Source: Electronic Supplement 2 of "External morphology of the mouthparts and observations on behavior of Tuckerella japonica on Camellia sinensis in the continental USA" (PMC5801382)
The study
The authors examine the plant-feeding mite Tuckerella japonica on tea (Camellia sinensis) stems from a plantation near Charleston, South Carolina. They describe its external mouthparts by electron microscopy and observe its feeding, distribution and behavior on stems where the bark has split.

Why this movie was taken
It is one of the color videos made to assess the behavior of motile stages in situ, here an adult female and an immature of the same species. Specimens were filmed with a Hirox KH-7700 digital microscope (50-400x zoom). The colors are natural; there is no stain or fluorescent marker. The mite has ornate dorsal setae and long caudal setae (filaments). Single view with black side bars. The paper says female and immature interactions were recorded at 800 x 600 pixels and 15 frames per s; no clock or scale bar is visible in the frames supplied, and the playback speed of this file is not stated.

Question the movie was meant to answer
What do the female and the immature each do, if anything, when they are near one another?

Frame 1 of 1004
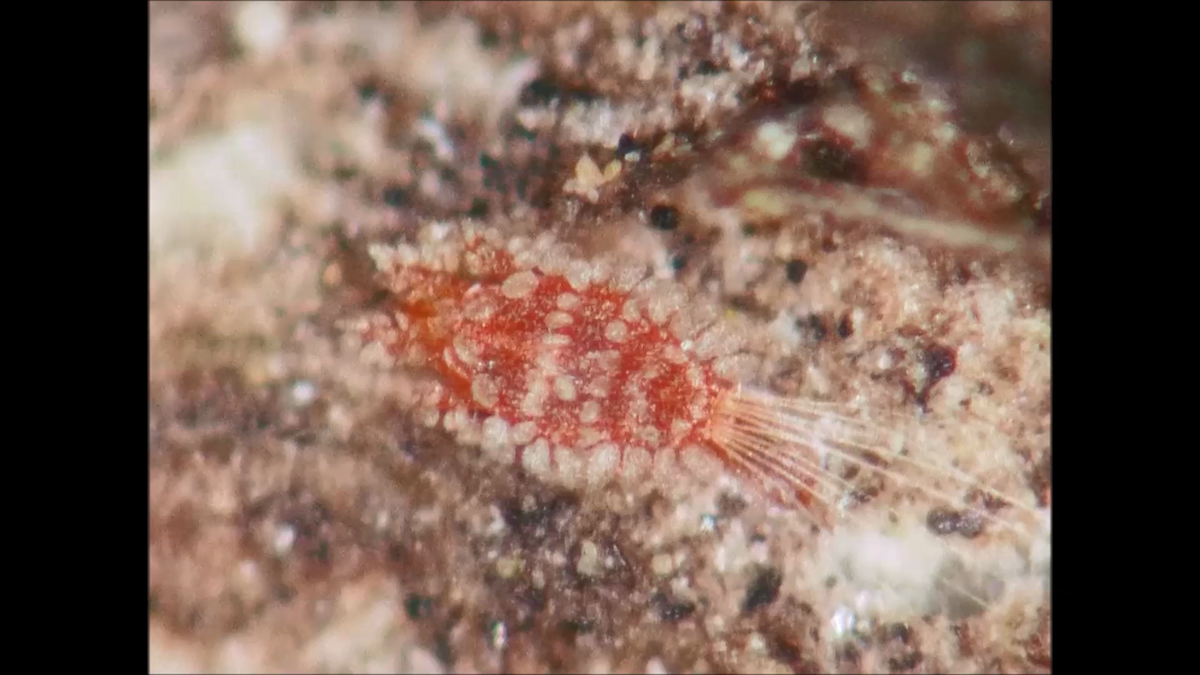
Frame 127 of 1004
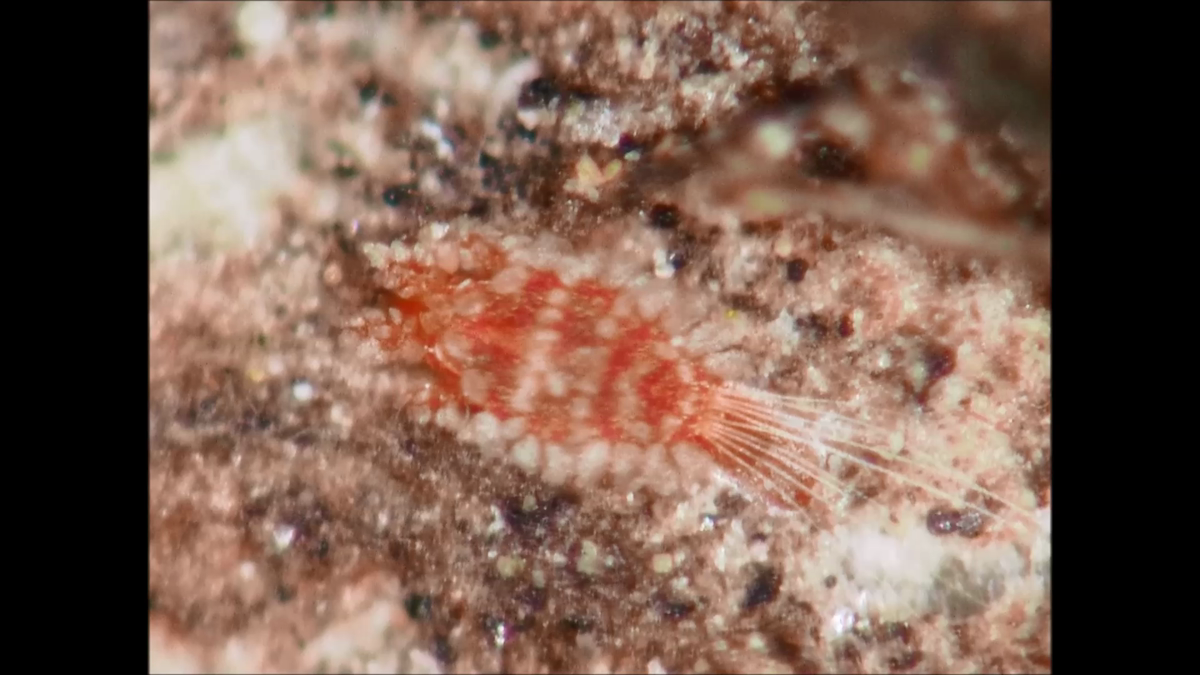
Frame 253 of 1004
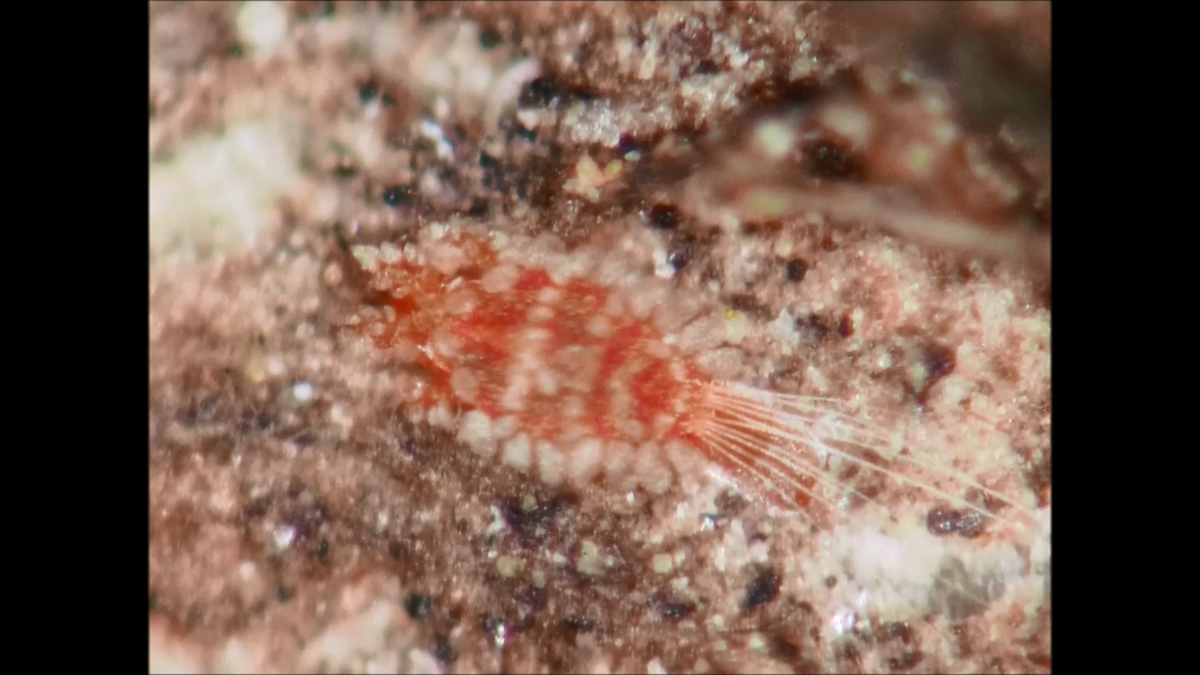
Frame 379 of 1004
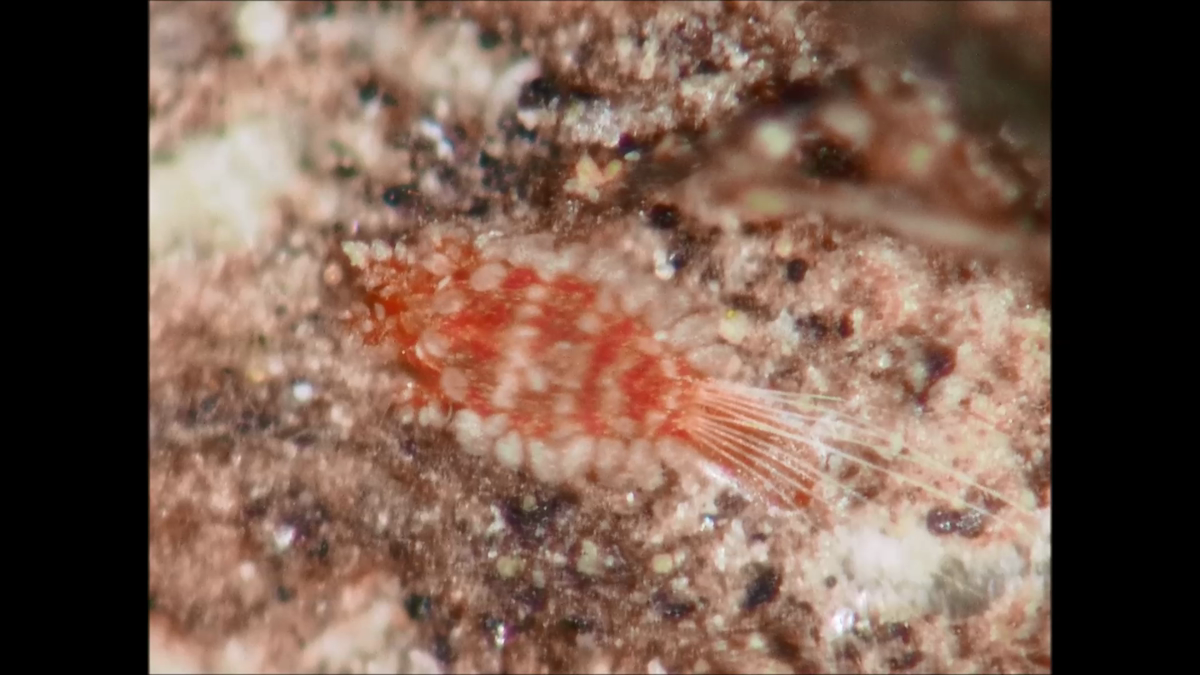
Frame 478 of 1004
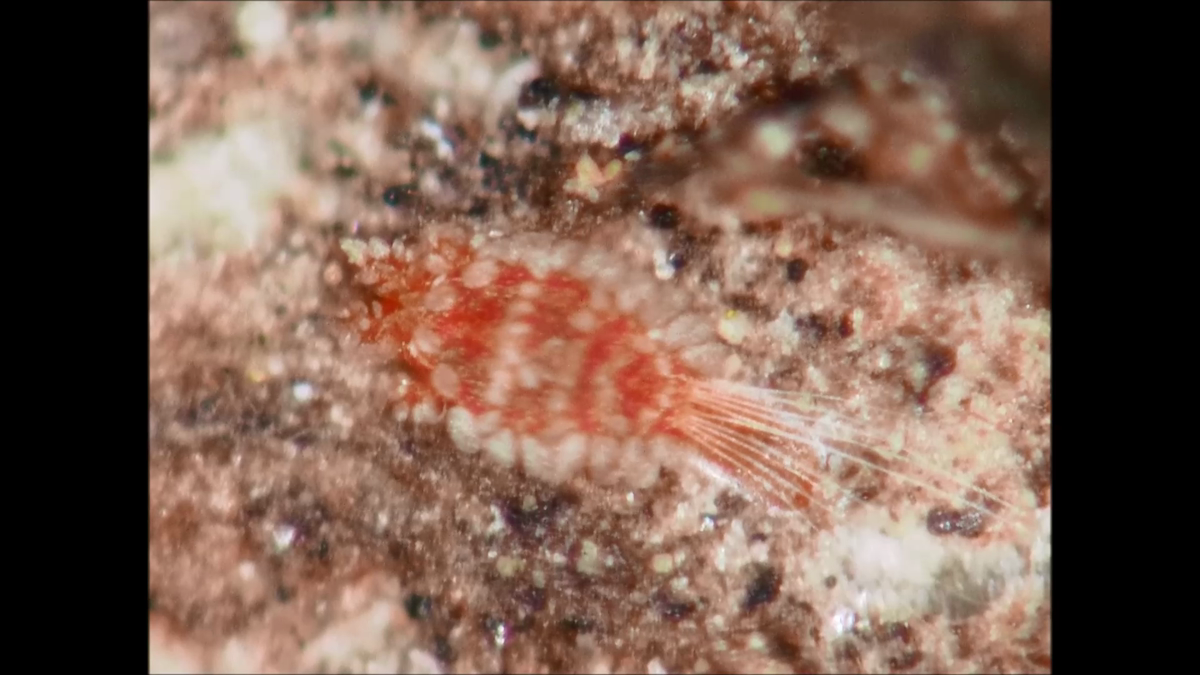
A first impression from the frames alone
The egg stays anchored to the bark while the female hauls herself off it. Seen: the exposed tip keeps its place against fixed bark marks from the first frame, while the trunk creeps forward in small, mostly irreversible gains behind foreleg tips that move less. Inference: the distal pole sticks or wedges before the near end is uncovered, so the bark acts as the clamp and walking as the extraction force. The junction between egg and genital opening is never visible, so she may instead be stepping off an egg already released.

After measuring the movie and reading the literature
Mite egg stays put while mother moves off
In the one filmed egg-laying by a peacock mite, the egg's far end stays in place on the bark while the mother creeps forward off it, but most of the egg, perhaps all, was already out when this film starts, so the film does not show whether she pulls the egg from her body.

What cannot be tested comes first. Neither movie shows the genital opening, no force or surface was tested, and only one female laying one egg was filmed, so the mechanism stays open.

The observation itself holds for that egg. The red tip's edge keeps its position to about 1 px throughout the movie, in 502 decoded frames, and artificial shifts of 1-8 px are recovered. Over frames 61-757 the trunk advances 77 px. My earlier half-pixel figure was too precise: its patch includes bark, and egg-only patches crossed by moving setae scatter by up to 3 px, or more when the template itself contains setae. The advance is ratchet-like, in about 16 irregular bursts with at most 1.4 px of retreat. The foreleg part is weakest: one foreleg, roughly tracked, moves less than the trunk and re-plants.

The interpretation, that bark clamps the egg while walking extracts it, cannot be settled. A still egg is expected whether it is stuck, wedged or lying free. Three things suggest it was largely delivered already. First, the companion file shows the same female at the same bark marks, with the tip at the same place to 1-2 px from its frame 94 while the trunk swings about 16 px sideways. That file probably comes first; the gap is unknown. Second, at frame 61 only 18-27% of the egg lies ahead of the dorsal rear margin, and none does by some point between frames 500 and 650, yet the creep continues and quickens. In related mites the opening lies ventrally ahead of the anus (established knowledge), which would put release earlier; tissue eversion could put it later. Third, the rear travels about 18 degrees off the egg's axis without visibly turning it, and a sudden lift at frames 881-901 leaves the far half still, with no strand visible.

I favour expulsion of most of the egg before the movie, then withdrawal by walking (about 60%). Some early extraction remains possible, about 30%. Against my reading stand the authors' word 'emerging' and the slow creep before a fast departure, which could mean resistance.

The paper already reports the act: the first two leg pairs pull the female forward and away from an emerging egg. It cites Supplement 1, but the files appear swapped. What is left as new is modest: the measured stillness and the overlap geometry for one egg. Fig. 2 shows ribs and a rim that might aid grip, untested. Searches, limited to open-access titles and abstracts, found no mite paper on this mechanism.

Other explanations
A. Anchor and haul (first reader): the bark holds the egg while walking draws it out. About 30% for some real extraction before about frame 500-650; below 10% for extraction through 757. For: fixed tip, roughly planted foreleg, authors' wording, slow early motion. Against: geometry above; off-axis travel without the egg turning. A still egg measures no holding force; sticking, wedging and resting are not separated.
B. Matched expulsion: internal pressure pushes the egg out as she steps forward, so no anchor is needed. About 10%, early frames only. For: also gives a still tip. Against: needs close matching to stepwise motion; with precision now about 1 px this is weaker evidence than I first gave.
C. Tracking, focus or compression artefact: below 3% for the tip being fixed to about 1 px. Two methods and shift controls agree. Refocusing in the first ~60 frames is real and those frames are less certain.
D. Pull passed to the egg: egg-trunk shift correlation at 61-757 is 0.04, p 0.48. Not informative: a free and a firmly held egg both predict zero.

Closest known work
Nearest, opened: PMC5801382 (source). Same act, front legs pull the female away from an emerging egg. Left as new: the egg tip's fixed position to about 1 px, its presence at the same spot in the companion file, and the overlap geometry, for one egg.
PMC9146881 (opened, passages): Tuckerella pavoniformis eggs wedged in crevices; no laying mechanics.
PMC4925686 (opened, passages): T. japonica eggs under peeled bark; no laying act.
PMC5727145 (opened by word search): no match for egg or oviposition.
PMC7412187, PMC10170840 (search openings only): leaf-insect eggs adhere to substrates; different animal, no walking extraction.
PMC8702418 (opening only): flat mite damage and insemination system.
Searches found no mite paper measuring this, within open-access titles and abstracts only.

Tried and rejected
Half-pixel precision was withdrawn: the patch behind it includes bark, and egg-only patches with crossing setae scatter by up to 3 px, or 13 px with a template containing setae. Tail-base tracking after about frame 740 stuck to bark and was discarded. Trunk templates lost lock near frame 1001 (correlation 0.3-0.6). A clipped MOESM1 track was redone; its egg-tip template also includes bark, so the colour edge is now the main basis. Egg-trunk correlation cannot separate a free from a held egg. A threshold mask for body length failed, so no body-length fraction is used. The red tip's sudden appearance at MOESM1 frame 94 is setae flipping off it; when it emerged is unknown. A grey streak near the near pole stays after the female leaves and looks like bark. Playback speed is unknown, so no real times.

